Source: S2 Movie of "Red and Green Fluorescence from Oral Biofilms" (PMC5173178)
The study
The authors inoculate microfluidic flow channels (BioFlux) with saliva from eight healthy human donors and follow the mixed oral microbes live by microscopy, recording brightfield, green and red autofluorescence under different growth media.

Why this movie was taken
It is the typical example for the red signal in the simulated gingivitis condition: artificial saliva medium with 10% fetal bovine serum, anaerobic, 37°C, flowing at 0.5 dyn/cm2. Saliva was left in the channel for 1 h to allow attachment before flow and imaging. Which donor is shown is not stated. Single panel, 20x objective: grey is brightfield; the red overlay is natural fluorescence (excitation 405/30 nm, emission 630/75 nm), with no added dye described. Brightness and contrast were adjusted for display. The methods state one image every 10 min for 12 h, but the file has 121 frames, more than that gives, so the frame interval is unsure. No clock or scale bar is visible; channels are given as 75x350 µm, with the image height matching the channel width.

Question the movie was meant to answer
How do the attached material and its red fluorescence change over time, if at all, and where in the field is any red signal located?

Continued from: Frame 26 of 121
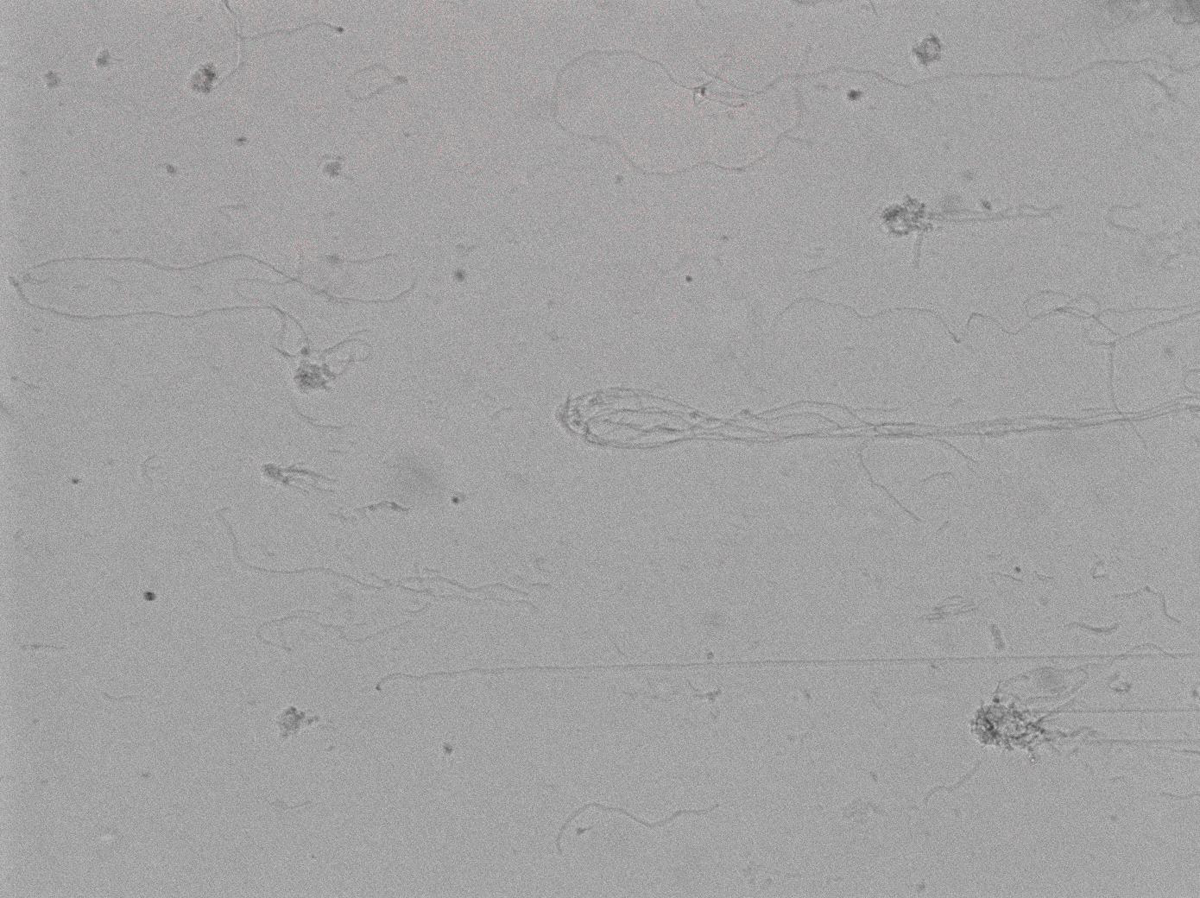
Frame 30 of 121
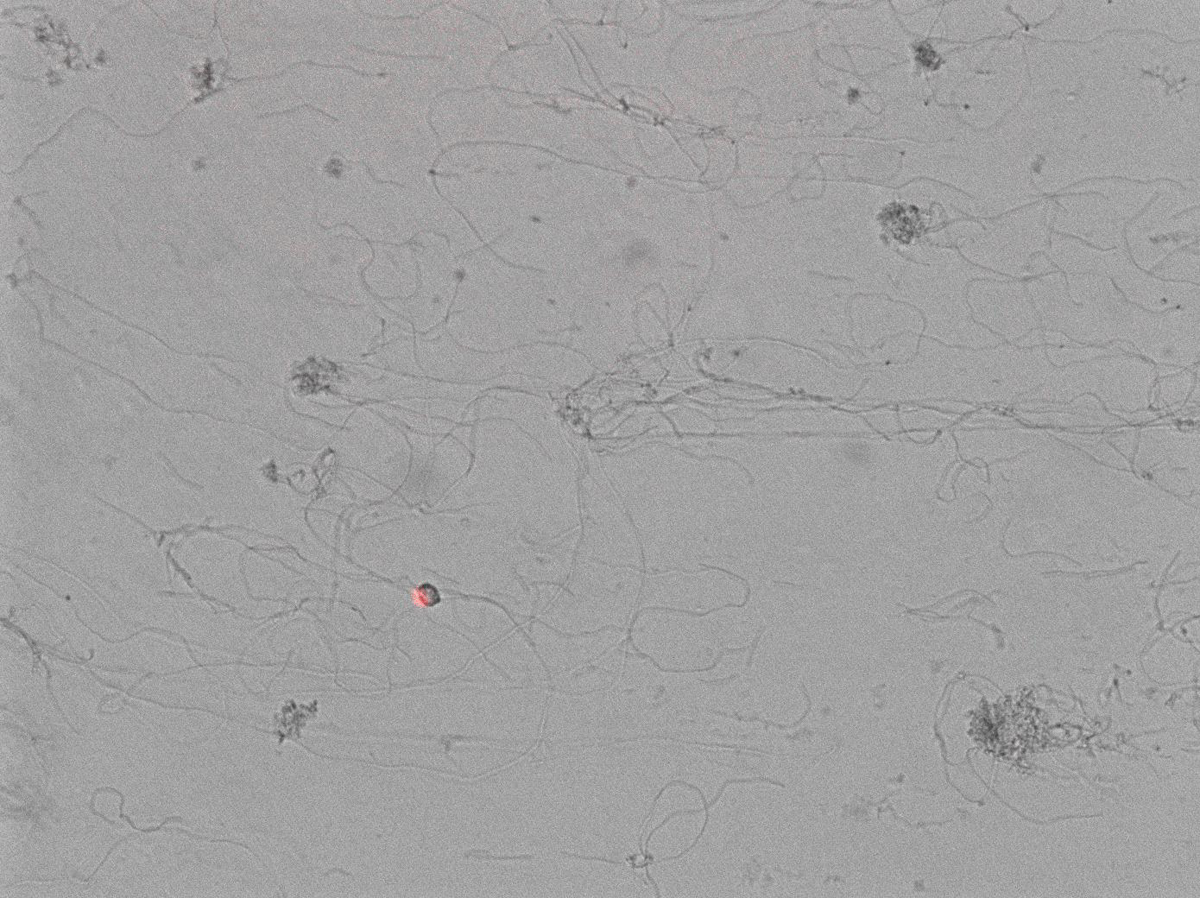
The biofilm rebuilds more gradually now, with anchored microcolonies growing while threads knit a new mesh between them. The most upstream of the larger clusters and the two downstream ones become denser and wider over successive frames without moving; the largest core goes from roughly 30 to 40 µm across. This steady, in-place thickening fits division better than the sudden mats did, although captured threads probably add bulk. The mesh itself is less stable: the 300 µm straight thread vanishes within one frame, and others appear, cross and are rearranged. The rope keeps its upstream anchor but loosens into several strands, with new threads bridging toward neighbouring clusters. Growth and snagging both probably contribute, and more threads offer more places to catch drifting material.

A compact body about 10 µm across carries strong 630 nm signal. It appears within the last interval beside a thread, with no local precursor, so it probably arrived already fluorescent and snagged there. The signal is offset from the body as before. The growing microcolonies and threads remain dark, so recovery of biomass has not brought fluorescence with it.

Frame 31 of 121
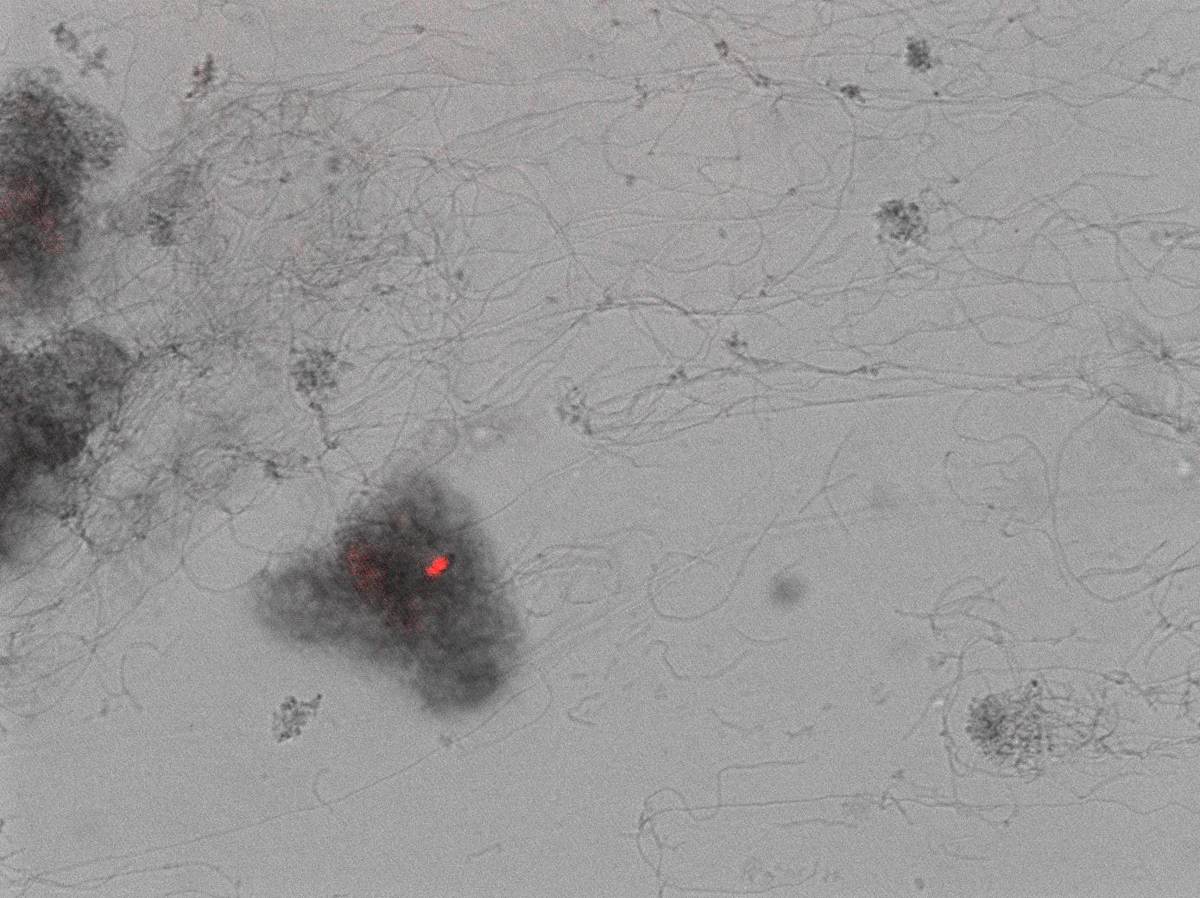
The biofilm has caught another wave of detached biomass. Within one interval, two dense masses occupy the upstream edge, and a third, about 100 µm across, lies among the anchored clusters, far too much for division in place. The third mass is blurred, so it probably sits above the surface, held by threads. A thick mesh now links the edge masses to the nearest settled microcolony, perhaps arriving with them or acting as the net that stopped them. Most anchored microcolonies keep their places, but many lower threads have gone and the central rope's strands have been rearranged, so capture and stripping occur together.

The strongest 630 nm focus lies within the third mass, about 12 µm from the previous fluorescent body. It may be that body, nudged and overlain, or a new arrival. Weaker patches came with this mass and the upper edge mass, while the similarly dark lower edge mass shows little; dark material alone therefore does not explain the grain. Settled microcolonies and threads remain largely dark.

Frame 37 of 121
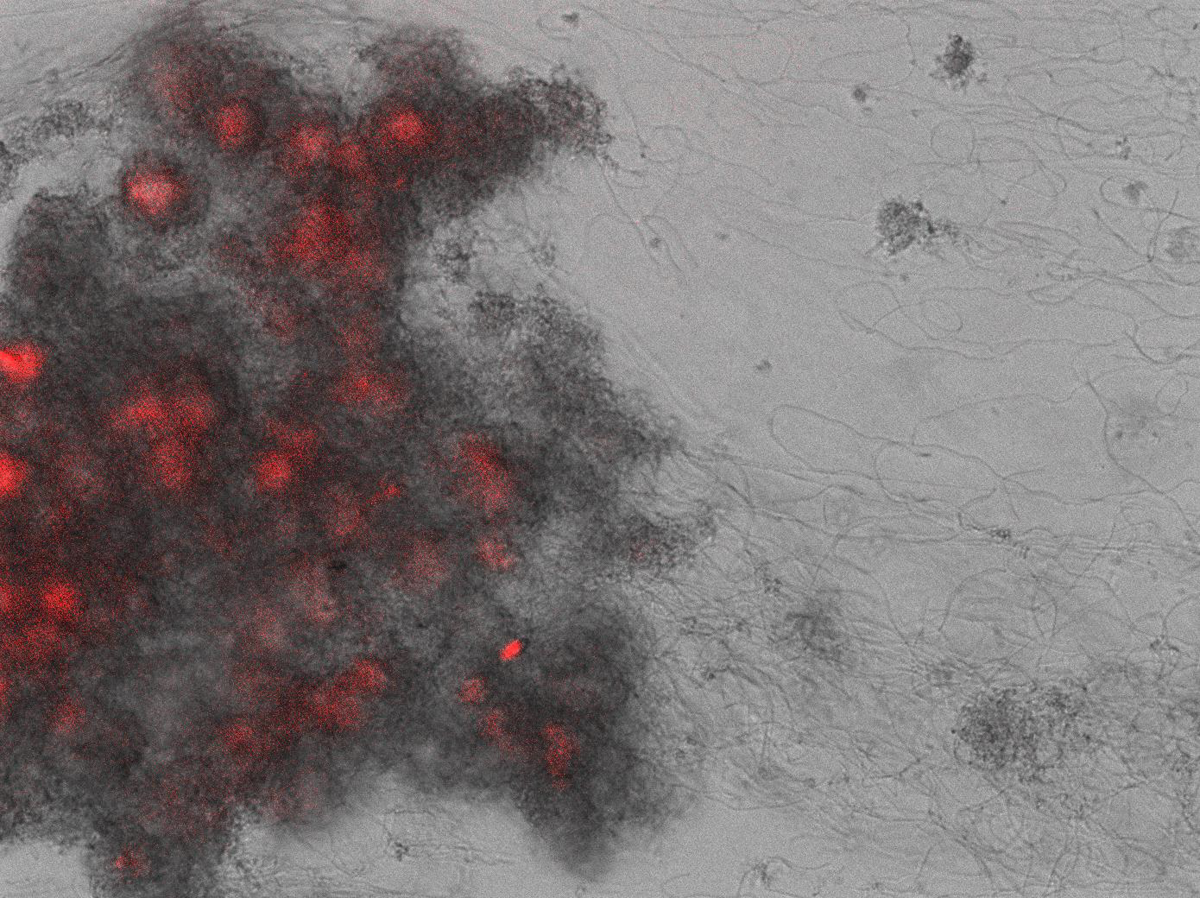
The biofilm now accumulates biomass that stays long enough for its fluorescence to develop. The upstream masses merge and advance as one mat; a dark inclusion within it travels over 100 µm in three intervals, too fast for growth. The mat meets the third mass, pushes or drags it downstream, then nearly stops, creeping only about 6 µm over the last two intervals. Threads, wall contacts or mutual bracing may have jammed it. One downstream microcolony holds position, while a smaller one slides about 15 µm.

Rounded 630 nm foci, roughly 15–25 µm wide, mark many parts of the mat. Some arrived with it, but others recognizably persist and brighten after it stalls, so import alone no longer suffices. Porphyrin accumulation in pigment-producing microcolonies is plausible, though compaction or focus could contribute. The compact body changes little and the exposed microcolonies and threads stay dark, arguing against a uniform display change. Signal is patchy even in thick regions, suggesting localized producers rather than biomass alone.

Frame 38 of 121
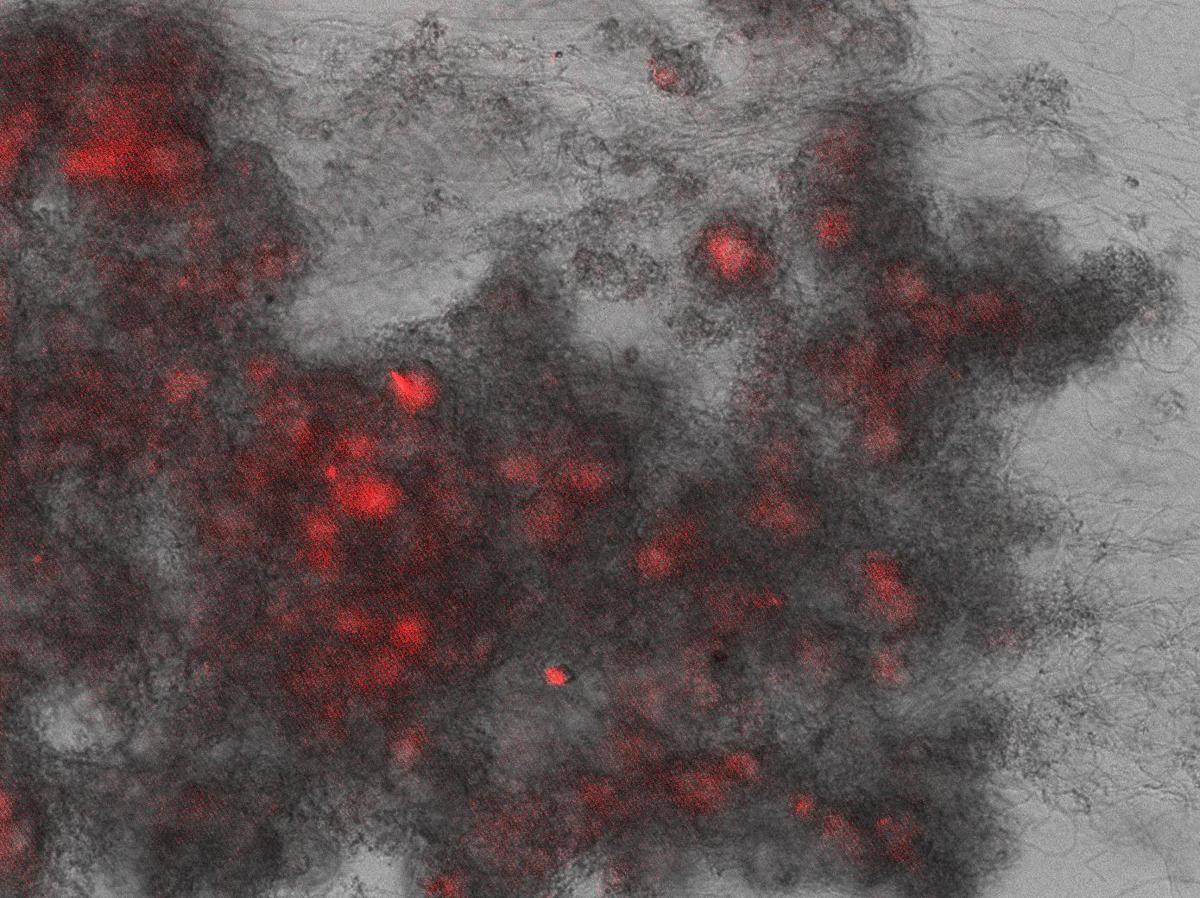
The captured mat breaks free of its jam and slides downstream as a cohesive but deformable mass. Recognizable fluorescent foci and the dark inclusion travel together by about 150 µm in the middle of the channel, while those along the upper side move about 225–240 µm. The mat therefore shears and opens a gap rather than shattering, consistent with bacteria held by tangled threads and probably extracellular matrix. Drag or a push from material behind probably overcame its attachments. More biomass follows from upstream, and the exposed downstream microcolonies are now overrun or swept away.

The 630 nm signal spreads by transport over this interval: foci keep their neighbours and shapes, without clear general brightening, and new bright patches enter with the following biomass. Fluorescence thus belongs to particular clusters inside the mat. The compact bright body, if the same one, shifts only about 20 µm, so it is probably held at or near the surface while the mat passes over it, rather than embedded in it.

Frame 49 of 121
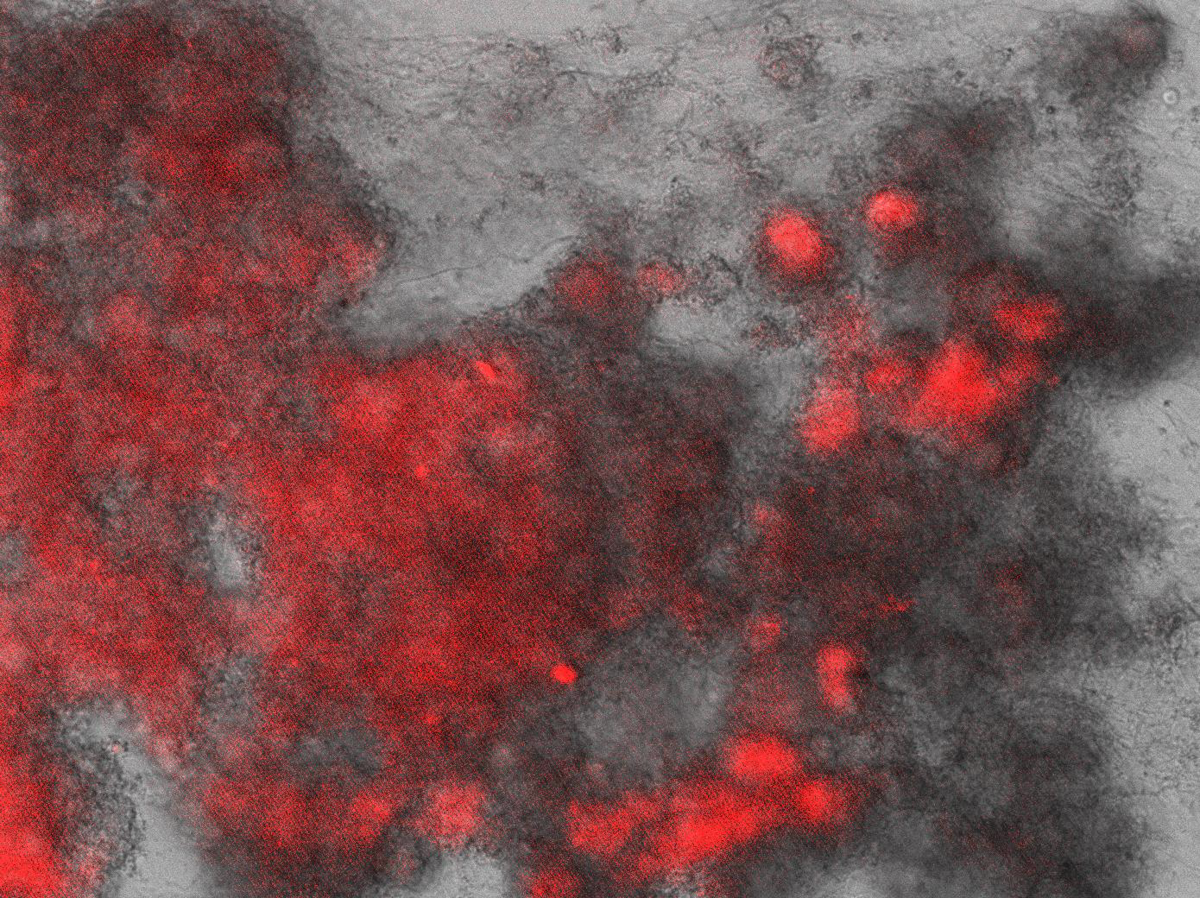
The captured mat has jammed again, and its fluorescence now develops mainly in place. It slides roughly 30 µm further at first, then nearly stops; the holes, the dark inclusion and neighbouring foci keep their arrangement. Early in this pause some foci soften or fade, but over the later part many clusters brighten strongly without moving, especially those along the lower side and near the downstream upper end. A curved focus beside the dark inclusion grows from faint to intense, and the upstream foci merge into a broad glow.

This supports local pigment build-up much more strongly than the earlier arrivals did. Porphyrin accumulation, growth of the producers, or both would fit; scattered light and focus may broaden the glow. One downstream focus fades while others brighten and the thick downstream front stays mostly dark, so neither a uniform display change nor biomass alone explains the pattern. In other work, black-pigmented anaerobes such as *Prevotella* emit this way, but the producers here remain unidentified.

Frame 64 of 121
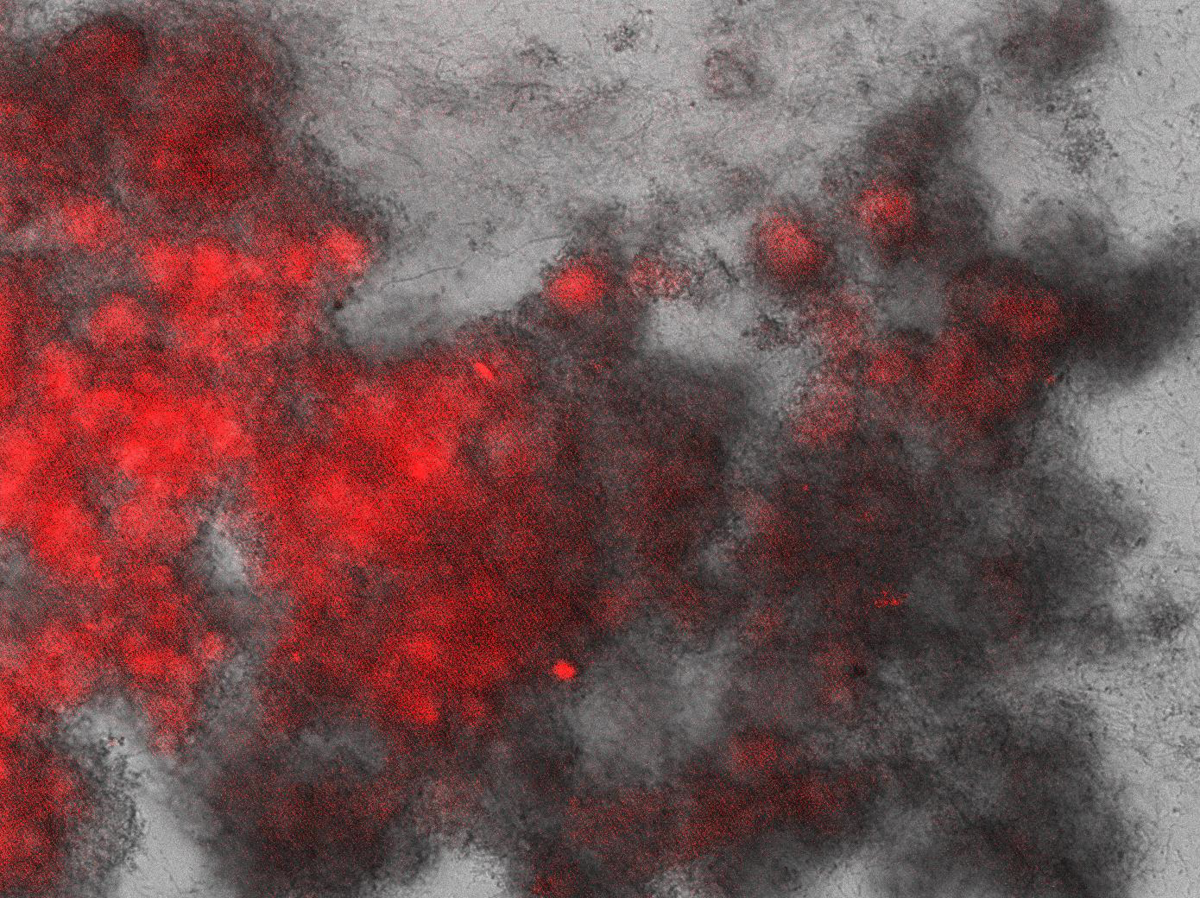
The jammed mat's core stays in place while its fluorescence rises and falls at different times in different clusters. The lower clusters, including the curved focus beside the dark inclusion, are at their peak as the interval opens and fall to roughly a third or a quarter. The downstream upper group peaks a few frames later, then loses over half its signal. The upstream half peaks about six frames in, stays bright for several more, and has only lately weakened into discrete foci; the straight seam in that glow is probably an imaging effect. The order runs broadly from the lower and downstream parts toward upstream, so a cue simply carried along by the flow is a poor explanation.

The faded clusters remain as dark biomass, and in the companion recording of this field their green autofluorescence rises slightly, so neither sloughing, lost focus nor dimmer light accounts for the loss. Porphyrin may be converted to haem, exported or photobleached by repeated violet exposure, but uniform bleaching alone would not give such staggered timing. In other work, *Prevotella intermedia* emits less near 634 nm as its cultures age (PMC4956196). Staggered growth or local nutrient supply is plausible here.

Loose aggregates beside the mat creep about 12–21 µm upstream, perhaps because the mat diverts flow or its threads recoil.

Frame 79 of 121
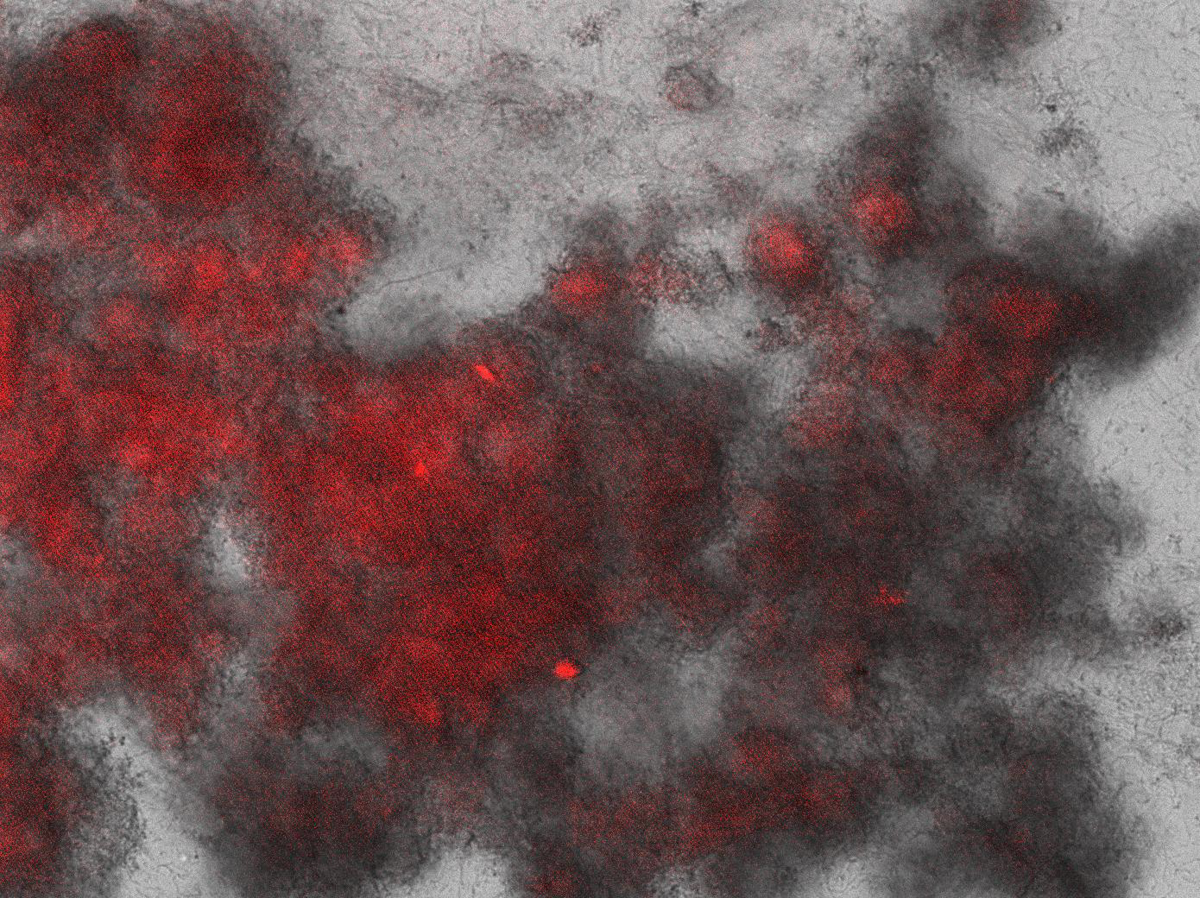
The jammed mat keeps losing its red fluorescence without losing its biomass. The upstream glow falls to about half, mostly over the first ten frames, then declines more slowly as a weak, grainy signal, while the dark clusters and holes beneath keep their arrangement. The downstream upper clusters, which had already faded, dim more gently, by about a quarter, and the rightmost by somewhat less. Green autofluorescence recorded in the same field rises slightly in both places, so the loss belongs to the red-emitting pigment rather than to light or focus. Slowing loss fits a porphyrin pool that is being converted, exported or bleached faster than it is replaced; because both regions now fade together, bleaching is a stronger candidate than during the staggered fall.

A second kind of source is now clearer. The compact bright body, a short rod-like focus and a tiny focus unmasked by the fading glow stay sharp and nearly constant. They also emit green, unlike the mat clusters, whose flare was almost purely red. They are therefore probably stable, broadly fluorescent particles or debris, rather than clusters actively changing their pigment.

Loose aggregates beside the mat creep another 10–14 µm upstream, and a darker mass by the upper wall moves about 25 µm. This slow, sustained drift makes a quick elastic recoil less likely; diverted flow or gradual relaxation of threads could cause it.

